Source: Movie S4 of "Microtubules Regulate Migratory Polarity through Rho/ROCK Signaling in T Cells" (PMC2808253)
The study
The authors use CCRF-CEM cells, a human acute T lymphoblastic leukaemia line, and human T-lymphoblasts. They film cells on the integrin ligand ICAM-1, with or without drugs that act on microtubules or on ROCK kinases, to test how microtubules and Rho signalling contribute to cell shape and movement.

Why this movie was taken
It is the untreated control for high-resolution filming of the cell edge, to be compared with a cell given the microtubule-depolymerizing drug nocodazole. The cell was plated in RPMI with 10% serum on an ICAM-1-coated glass-bottom dish; no added chemokine is mentioned for this movie. Single panel, greyscale transmitted light with no fluorescent marker (it looks like phase contrast; the paper does not say). The label reads "CCRF-CEM control". One frame per second; the printed clock runs from 0 to 79 sec. There is no scale bar in the frames.

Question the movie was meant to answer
What do the edge, shape and position of an untreated T cell do over about 80 seconds on ICAM-1, and what kind of protrusions, if any, does it make?

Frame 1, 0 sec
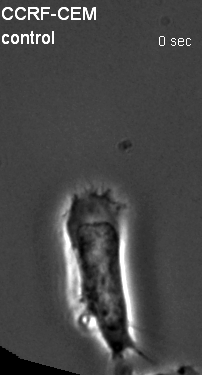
This leukaemic T cell is already polarised on ICAM-1, with a thin front, a long thick body and a tapered rear. Its integrin LFA-1 should be what grips the ICAM-1. In migrating T cells generally, actin polymerisation pushes the front membrane outward as lamellipodia and fine spikes, while RhoA and ROCK drive myosin II to contract the body and pull in the rear, often a uropod. The microtubule-organising centre usually sits behind the nucleus. Losing microtubules can release the Rho activator GEF-H1 and raise contractility, in some cells favouring blebs over lamellipodia. This untreated cell therefore sets the baseline for nocodazole.

At time zero the front is a thin, largely organelle-free apron fringed with short, irregular spikes and small folds, which suggests actin-driven protrusion rather than smooth, rounded blebs. Behind it, a sharp dark arc marks where the thick body begins, probably the front of the nucleus or of the organelle-rich cytoplasm. The bright phase halo along the flanks fits a tall body. The rear narrows to a point with thin fibres, probably retraction fibres or adhesive tethers, close to what may be another cell. A small round body on one flank could be a bleb or attached debris. One frame shows polarity, but not yet movement.

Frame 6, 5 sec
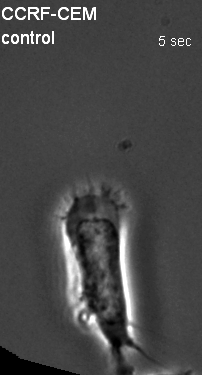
The T cell is now crawling, and its contents move before its edge does. The nuclear or organelle-rich boundary and the tapering rear have each advanced by roughly 2% of the cell's length, while the outermost fringe has gained less than 1%. The body therefore begins to close on the leading edge with little change in overall shape.

At the front, the very thin veil ribbed with radial spikes keeps about the same reach ahead of the darker apron and widens mainly round one shoulder, while a slender central spike lengthens. That fits a branched-actin lamellipodium stiffened by filopodia-like bundles, redistributing more than advancing; a pressure-driven bleb would more likely appear as a smooth dome. The darker patch within the apron may be a local thickening or a ruffle.

At the rear, the bright-edged object, probably a neighbouring cell, draws away in the opposite direction at about the cell's own speed, so the stalk and side fibre become exposed between them. They look longer, which could mean stretching or simply uncovering; adhesions at the rear probably still hold. The round flank body travels with the cell without growing, so it is probably attached and not an expanding bleb.

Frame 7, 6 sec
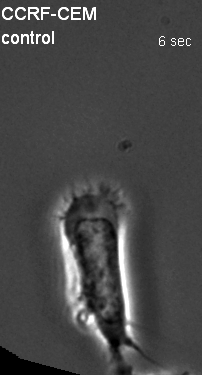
Over this single second the T cell holds its polarised shape, with no net advance that can be separated from a small sideways jump of about 0.8% of cell length. The front fringe, body contents, tail and side fibre, and the separate neighbour behind, all shift together, so this is movement of the dish and not contraction, slipping or internal flow. The earlier forward creep averages about 0.4% of cell length per second, so a one-second step should be barely visible.

Within that shift the front edge is the livelier part: its fine spikes change slightly in length and angle, while the veil keeps about the same reach. This could reflect rapid actin assembly and disassembly in small bundles, or spikes tilting out of focus. No smooth, rounded bleb appears at the front. The rear stalk and side fibre keep their place relative to the body, probably still held by adhesions, and the flank body has not grown.

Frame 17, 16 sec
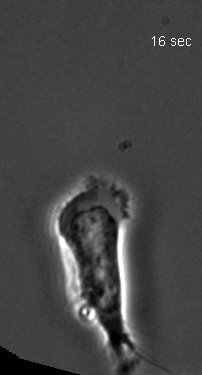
The T cell keeps crawling while its front reorganises. The nuclear or organelle-rich boundary advances by roughly 6% of cell length, the outermost veil by 3 to 4% and the rear junction by only about 1%. The body thus closes on the leading edge and the cell stretches slightly, perhaps because adhesions still resist at the rear.

On one shoulder the fine spikes shorten by about 9 to 11 sec and give way to a smoother, broader apron, as if lamellipodial membrane filled in between them. On the other shoulder they become short, dark knobs forming a serrated band by 14 to 16 sec, probably ruffles or folded-back actin bundles. This suggests that actin protrusion is redistributed locally. A small rounded lobe appears at the tip from about 13 sec; it could be a ruffle or a minor bleb, but it has not ballooned.

Behind, the neighbouring cell has withdrawn from view by about 12 to 14 sec, leaving a dark blob behind the tail. The side fibre now shows dark and straight well past the tail. Because the tail has hardly moved, the fibre has probably been uncovered or pulled taut as the neighbour left, more than paid out by this cell. The flank body moves forward without growing.

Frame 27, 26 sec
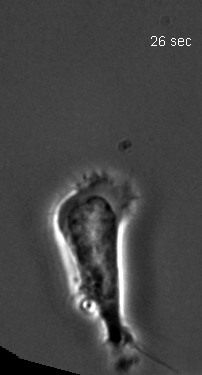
The T cell keeps crawling, and its contents are moving forward faster than its tail. The front nuclear or organelle-rich boundary advances by about another 6% of cell length, the flank body somewhat less and the rear junction least. The back of the body narrows into a wedge as the stalk thins, consistent with adhesions holding the tail while myosin II contraction probably helps squeeze or pull the contents forward.

The leading edge swaps protrusion sites again. The serrated band on one shoulder breaks up by about 21 sec, giving way to a faint veil with a few longer, fine spikes by 23 to 24 sec. Short spikes then reappear across the tip and onto the formerly smooth shoulder. That shoulder's side gains a brighter halo, suggesting its thin margin has withdrawn or thickened. The earlier rounded lobe merges into this jagged edge without ballooning, favouring a ruffle over a bleb. Protrusion still looks actin-driven, with short-lived local structures on a persistent front.

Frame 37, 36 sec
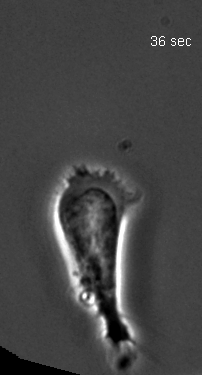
The T cell is still shifting its contents forward while its tail stays held. The nuclear or organelle-rich boundary and the flank body each advance about 5% of cell length, but the far end of the stalk hardly moves, so the dark neck lengthens. The granular contents also spread into the clear crescent beside one flank, giving a broader front and narrower back. Rear myosin II squeezing is a plausible cause, although traction from the front could contribute.

The side fibre, already weakening since about 26 sec, vanishes along nearly its whole length between 33 and 34 sec, leaving a short stub at the tail corner and one or two faint strands. The stub and dark blob beside it stay sharp, so a change of focus is unlikely; the tether probably let go or snapped, with any recoil finished inside one second. The tail does not jump forward, so this fibre was not its main anchor.

At the front, the faint veil gives way by 31 to 33 sec to short spikes around most of the rim, which gains 3 to 4% of cell length, nearly keeping up with the body. The shoulder that had withdrawn spreads again and gathers dark spikes by 36 sec, while the other forms a small curled flap, more likely a ruffle than a bleb. Actin protrusion thus appears to keep switching sites.

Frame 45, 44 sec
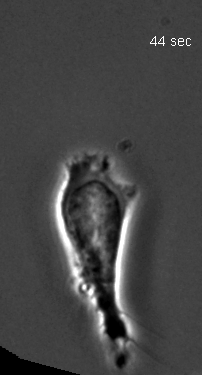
The T cell now gains ground at its front again, pushing out one narrower lobe instead of a broad fan. The tip advances roughly 7% of cell length against about 5% for the nuclear or organelle-rich boundary, so the body no longer closes on the edge. From about 39 sec the teeth at the centre give way to a faint veil, and by 43 to 44 sec dark, irregular folds and short spikes crown the lobe. Beside it the margin turns concave and the curled flap condenses into a dark knob, probably a ruffle left as actin assembly concentrates at the tip. No smooth dome inflates.

At the rear, the tail end slims and creeps forward only about 2%, so the cell lengthens. A fine fibre higher on the neck is clear from about 38 sec, and at 41 to 42 sec a second grows visible from the stub at the tail corner, along the path of the faint strands. It is fainter and shorter than the tether lost at 33 to 34 sec, so that loss was not simply undone; a remaining strand has more probably come under tension. Both are probably retraction fibres still holding the tail.

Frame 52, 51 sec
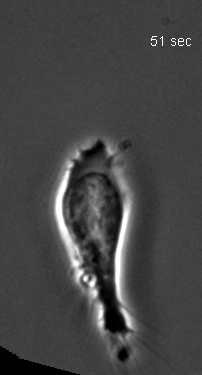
The T cell is now advancing along its whole length, fastest at the front. The tip gains about 7% of cell length, the nuclear or organelle-rich boundary and flank body about 5%, and the tail about 3%. The tail is therefore yielding more than before, probably as some adhesions release or slip under myosin II tension, but the cell still lengthens.

Protrusion narrows further onto one tip. The separate folds there merge by 47 to 49 sec into a thick, dark crest that is pointed and jagged by 51 sec, more like an actin-rich ruffle than a smooth bleb. Over the same seconds the knob left on the shoulder fades and that margin flattens, so the side protrusion has probably been resorbed. From about 49 sec a fine spike extends from a second, smaller knob beside the crest, probably a filopodium-like bundle.

Fine fibres now show on both sides of the tail, probably retraction fibres drawn out as it advances. The dark blob behind follows the tail, moving about 4% of cell length, which suggests it is attached.

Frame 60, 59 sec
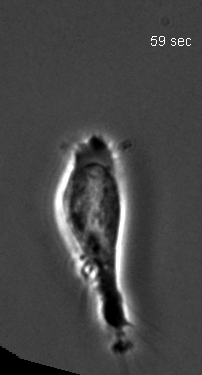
The T cell's rear is now keeping pace with its front, so the stretch of the last intervals has stopped. The dark tip gains only about 2 to 3% of cell length and its outer fringe about 4%, against roughly 5% for the nuclear or organelle-rich boundary and flank body and 3 to 4% for the tail. The tail base changes from blunt and jagged to smoother and rounded, probably as adhesions yield under myosin II tension, though fibres still anchor one corner. The dark blob behind advances too and turns from round to lobed. From about 53 sec a faint, broad strand trails behind it, probably membrane or a retraction fibre paid out as the blob is towed, which supports attachment.

The front also narrows, with both shoulders drawing in and losing their spikes, which could reflect side adhesions releasing or cortical contraction. At the tip, the pointed crest compacts into a dark knob, still more like a ruffle than an inflating bleb. From about 54 to 55 sec a faint patch appears beside it and slides outward by nearly a tenth of cell length by 59 sec. It is probably the end of a thin process reaching or folding sideways, although its link to the cell is not resolved.

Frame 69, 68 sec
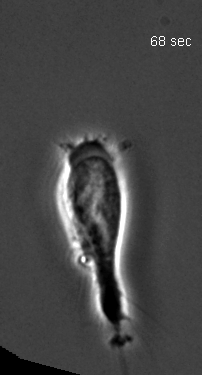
The T cell's front has paused while its body catches up, so the cell shortens slightly. The outermost spikes gain almost no ground, but the nuclear or organelle-rich boundary advances about 4% of cell length, the flank body about 5%, and the tail and its trailing blob only about 2 to 3%. Actomyosin contraction behind the nucleus probably helps drive the contents forward: the bulging flank flattens and the dark neck lengthens as the granular interior rearranges. The tail base tapers again, still linked to side fibres, so adhesions there are probably still resisting.

At the tip, the compact knob breaks into several teeth by 62 to 64 sec, then leaves a broad, dark, rounded apron fringed with fine spikes. The fringe and lack of forward swelling favour a thickened lamella over a bleb. The faint outgrowth beside one shoulder sharpens into a branched, spiky process by about 65 sec, probably filopodia-like actin bundles, so protrusion is spreading sideways again after concentrating at one tip.

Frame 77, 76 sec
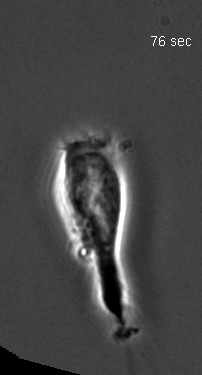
The T cell's rear is now catching up with a nearly stalled front, so the cell shortens and its tail probably loses some of its hold. The tail base, its blob and the flank body each advance about 5% of cell length, against roughly 2% for the nuclear or organelle-rich boundary and 1 to 2% for the spikes. The remaining side fibre fades from about 72 sec, and the spur at the tail corner disappears as the base draws into a thin point leading to the blob. Losing both together favours partial release under myosin II tension. No abrupt recoil is visible.

At the front, the domed apron flattens by 72 to 73 sec into a wide, dark, jagged band, probably a transverse ruffle with actin protrusion spread across the edge; no bleb inflates. The side process shortens as its outer arm draws back and the widening apron takes in its base. Because it grew out from beside the tip earlier, it is more probably a cell process being resorbed than debris the cell has met.

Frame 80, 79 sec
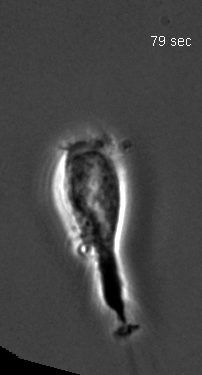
The T cell's rear is still edging forward behind a front that has stopped gaining ground, so the body keeps shortening slightly. The flank body, tail base and blob each advance 1 to 2% of cell length, while the nuclear or organelle-rich boundary and outer fringe barely move. The neck still narrows to a thin link with the blob, and a faint strand still trails behind the blob, probably paid out as it is towed. Faint fibres also remain beside the tail corner, so any adhesive release there is incomplete.

At the front, the transverse ruffle breaks into a flatter strip on one side and a dark clump on the other. Beyond that clump, on the shoulder opposite the shrunken side process, a soft, spiky flap lifts ahead of the rim, so actin protrusion has probably switched shoulders again. It does not round up like a bleb.

Over the 79 seconds, this untreated cell's body has crawled about 40% of its starting length while staying polarised. Its edge kept switching among veils, spikes and ruffles, probably actin-driven, with no clear expanding bleb.

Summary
A crawling T cell couples front protrusion, probably driven by actin, to grip through LFA-1 on ICAM-1 and, probably, to myosin II contraction that moves the body and frees the rear. This cell was polarised at 0 sec, with a thin spiky apron, a thick body and a tethered tail next to what was probably another cell, which withdrew by about 12 to 14 sec. From 5 to 36 sec it crept forward, its contents closing on the edge while the tail lagged; one tail tether vanished within a second at 33 to 34 sec. Veils, spikes and ruffles meanwhile swapped places along the front. From about 36 to 51 sec protrusion concentrated in one narrow lobe, the tip gained ground and the cell lengthened. By 59 sec the tail was keeping pace. From 59 to 79 sec the front nearly stalled and spread sideways while body and rear caught up, shortening the cell. Overall, the nuclear or organelle-rich boundary advanced roughly 40% of the starting cell length, the tip about 30% and the tail about a quarter.

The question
Over 79 seconds this untreated T cell stays polarised and crawls persistently in one direction. Its edge makes thin veils, fine spikes and dark ruffles that last seconds, and its shape shifts from a broad column to a rounded body with a narrow tail. Shape is answered clearly by the frames at 0, 44 and 79 sec. Position is answered less strictly: the whole dish jumps slightly at 6 to 7 sec while the speck ahead does not, so the speck is probably in the light path and fixes no point on the ICAM-1. The unequal advance of front, body and tail is still secure, since dish movement would carry all three alike. Protrusion type is answered only partly: spikes at 0 sec, the serrated band at 16 sec and the jagged band at 76 sec favour actin-driven structures. The rounded lobe (from 13 sec) and dark knob (59 sec) never ballooned, unlike the round bulges at the edge of the nocodazole-treated cell in Movie S5, but small blebs cannot be excluded without an actin or membrane marker. It is one cell, without a scale bar.

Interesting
1. The cell's contents outran both tip and tail, so the apron narrowed and a dark neck lengthened. This could mean rear squeezing or forward pulling on the nucleus during uropod formation. The movement is clear; the cause is a guess. Test: image DNA and myosin II together, then inhibit myosin locally.

2. The cell tows a dark blob on a thin link, with a faint strand trailing behind it from about 53 sec. It was already behind the tail when the neighbour withdrew, so it could be uropod membrane, a remnant of contact with that cell, or debris. Attachment is likely, its identity unknown. In other T cells on ICAM-1, blocking calpain leaves LFA-1 clusters and long extensions at the rear (PMC2994845). Test: use a membrane dye and LFA-1 labelling, with interference reflection to map rear adhesion.

3. Tip advance and body catch-up alternate: the tip leads from about 36 to 51 sec, then stalls. This could reflect membrane tension or adhesion limiting protrusion until the rear yields. Confidence is low, with about one cycle seen. Test: take kymographs of many cells over several minutes, with an actin reporter and a tension probe.

